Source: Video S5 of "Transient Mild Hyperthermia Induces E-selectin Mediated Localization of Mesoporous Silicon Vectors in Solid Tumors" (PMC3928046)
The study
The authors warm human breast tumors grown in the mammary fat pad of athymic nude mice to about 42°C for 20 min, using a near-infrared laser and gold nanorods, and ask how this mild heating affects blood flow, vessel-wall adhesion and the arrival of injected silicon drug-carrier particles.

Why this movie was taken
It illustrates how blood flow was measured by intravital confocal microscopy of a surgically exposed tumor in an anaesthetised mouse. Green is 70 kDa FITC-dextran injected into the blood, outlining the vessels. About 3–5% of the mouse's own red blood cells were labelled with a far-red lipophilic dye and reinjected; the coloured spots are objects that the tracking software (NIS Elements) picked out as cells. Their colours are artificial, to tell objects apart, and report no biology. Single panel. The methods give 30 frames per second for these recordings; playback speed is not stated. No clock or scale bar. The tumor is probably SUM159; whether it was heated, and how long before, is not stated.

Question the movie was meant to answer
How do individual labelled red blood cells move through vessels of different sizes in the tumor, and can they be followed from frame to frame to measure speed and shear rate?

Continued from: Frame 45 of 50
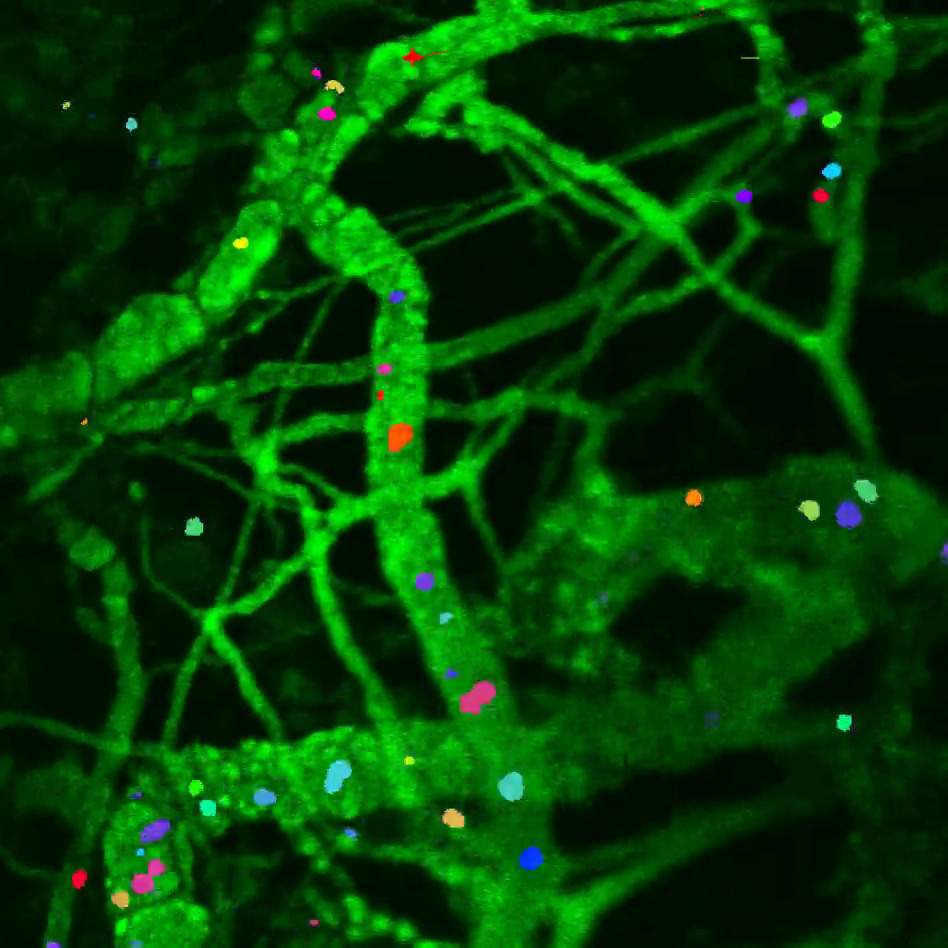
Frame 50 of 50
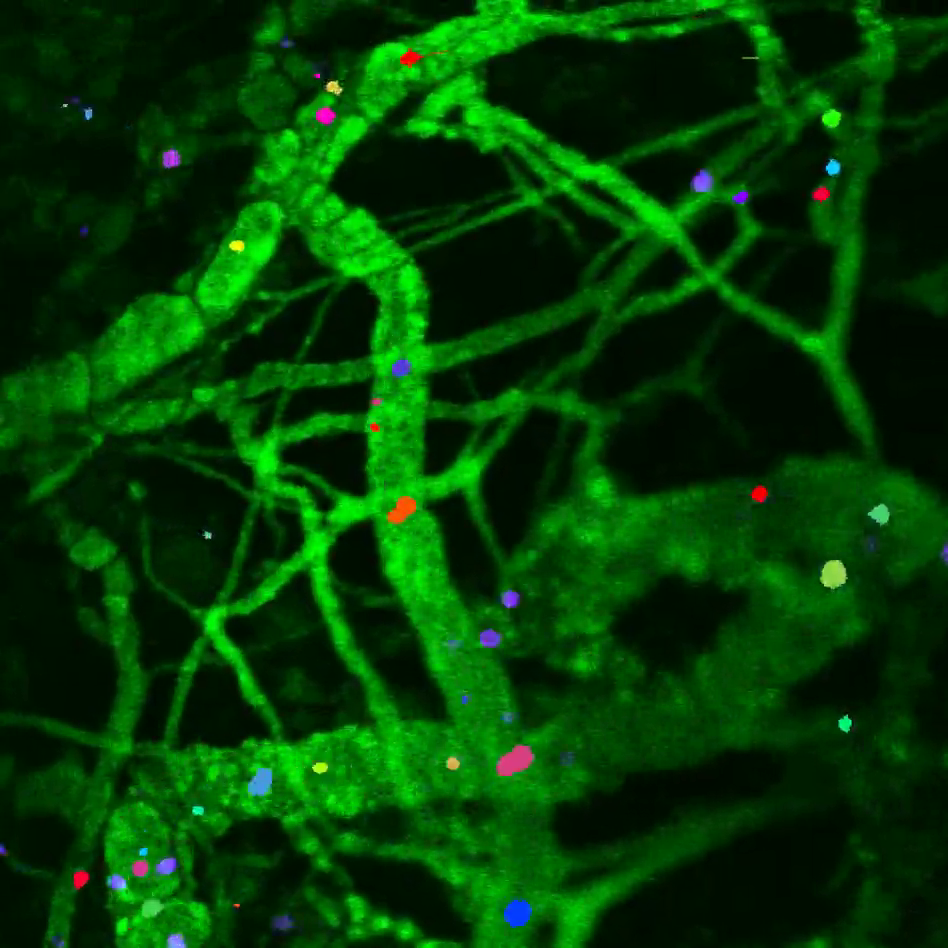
Blood holds its routes to the end, with the tissue almost still over four real steps (frame 49 repeats frame 48). The central trunk remains sheared: labelled red cells near the axis descend almost in step, while two along the left wall cover a little under half their distance, as wall drag predicts.

A lower-arm cell approaches the junction at about twice trunk speed. The outlet, carrying a cell that came down the trunk, drains at roughly three quarters of trunk speed, and the wide vessel carries cells at trunk pace or slightly faster. The next trunk pair reaches the wide vessel heading down and right, not left.

The far-upper-right cell enters the dim diagonal vessel, slowing from about twice trunk speed to roughly 1.6 times. Cells again round the loop while one at its outer edge lags. Others emerging beside the trunk keep the suspected feeder plausible.

The object in the upper-left trunk has not stayed quite fixed: since the first frame it has crept a short way down that vessel, at about a twentieth of central-trunk speed, so blood there is probably almost stagnant rather than fully stopped.

The rising cell now probably lies over the wide vessel without being swept left, which favours overlap over inflow, though a lower-arm cell crosses its path and may have taken its label. Individual cells can be followed, but crowding and label swaps make uncorrected speed and shear unreliable.

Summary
This tumor's blood runs in steady streams through vessels that overlap, and vessels that look joined carry quite different flows. Labelled red cells descend the central trunk, and others circle the dim loop, right along its upper arm and back along its lower (turn clear by frame 8). The two streams meet in the image at the trunk's foot but take separate exits. The trunk cells that could be followed, at least four, all continued down into the outlet below; the lower-arm cells that could be followed all ran left into the wide vessel (frames 8–23 and 36–50). By frame 13 a cell turns from the wide vessel into the descending limb. The trunk is probably fed from a dim vessel beyond the upper fork (frames 11–17 and 30–36).

The loop's lower arm usually runs about twice as fast as the trunk. In the trunk, cells along the left wall lag axial cells (frames 16–22 and 36–50), as wall drag predicts. Tissue motion, probably breathing, displaces everything early on and in frames 31–38, but flow relative to the walls persists. Every fifth frame or so is a repeat, leaving 40 distinct images; at the native 30 frames per second they would span about 1.3 seconds.

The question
The movie answers this partly. Individual cells can be followed over many frames: around the loop (frame 8), down the trunk into the outlet, and across the trunk in a separate thin vessel (frames 22–31). Calibre does not predict speed, since cells in some thin branches match or outpace trunk cells.

Absolute speed needs a scale, but shear rate depends only on speed divided by diameter, so it needs only the timing. Using 8 × cell speed / diameter, the thin crossing vessel has roughly three times the trunk's wall shear rate, because it is less than half as wide and its cell moves about 1.4 times as fast. If each distinct image is 1/30 s, that is very roughly 220 against 70 per second; the timing and the blurred vessel edges make these only estimates. Tissue motion (frames 32–37), fused cells (31, 36) and label swaps (3, 8, 22, 38–45) would bias uncorrected tracks.

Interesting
1. The upper-left trunk is nearly stagnant beside a briskly flowing neighbour. Three objects in it creep the same way along the vessel from frame 1 to 50, the fastest at about a twentieth of central-trunk speed. They could be cells in very slow blood, rolling or loosely held cells, or labelled debris. The creep is fairly secure; its cause is not. Longer recording with platelet and leukocyte labels would separate these.

2. Flat images overstate connections. A thin vessel crosses the trunk without exchanging its tracked cell (frames 22–31), and the trunk and loop streams cross at the trunk's foot without a tracked cell switching. I am fairly sure of the first and think the second likely; a second feeder probably passes beneath the trunk to supply the loop. Depth stacks with tracking would map true branches and place the rising stream beside the outlet.

3. Trunk cells near the wall move at roughly a third to half of axial speed (frames 36–50). This slow layer, fairly secure apart from depth effects, might favour contact between injected particles and endothelium. That link is a guess; tracking labelled particles beside red cells before and after heating would test it.

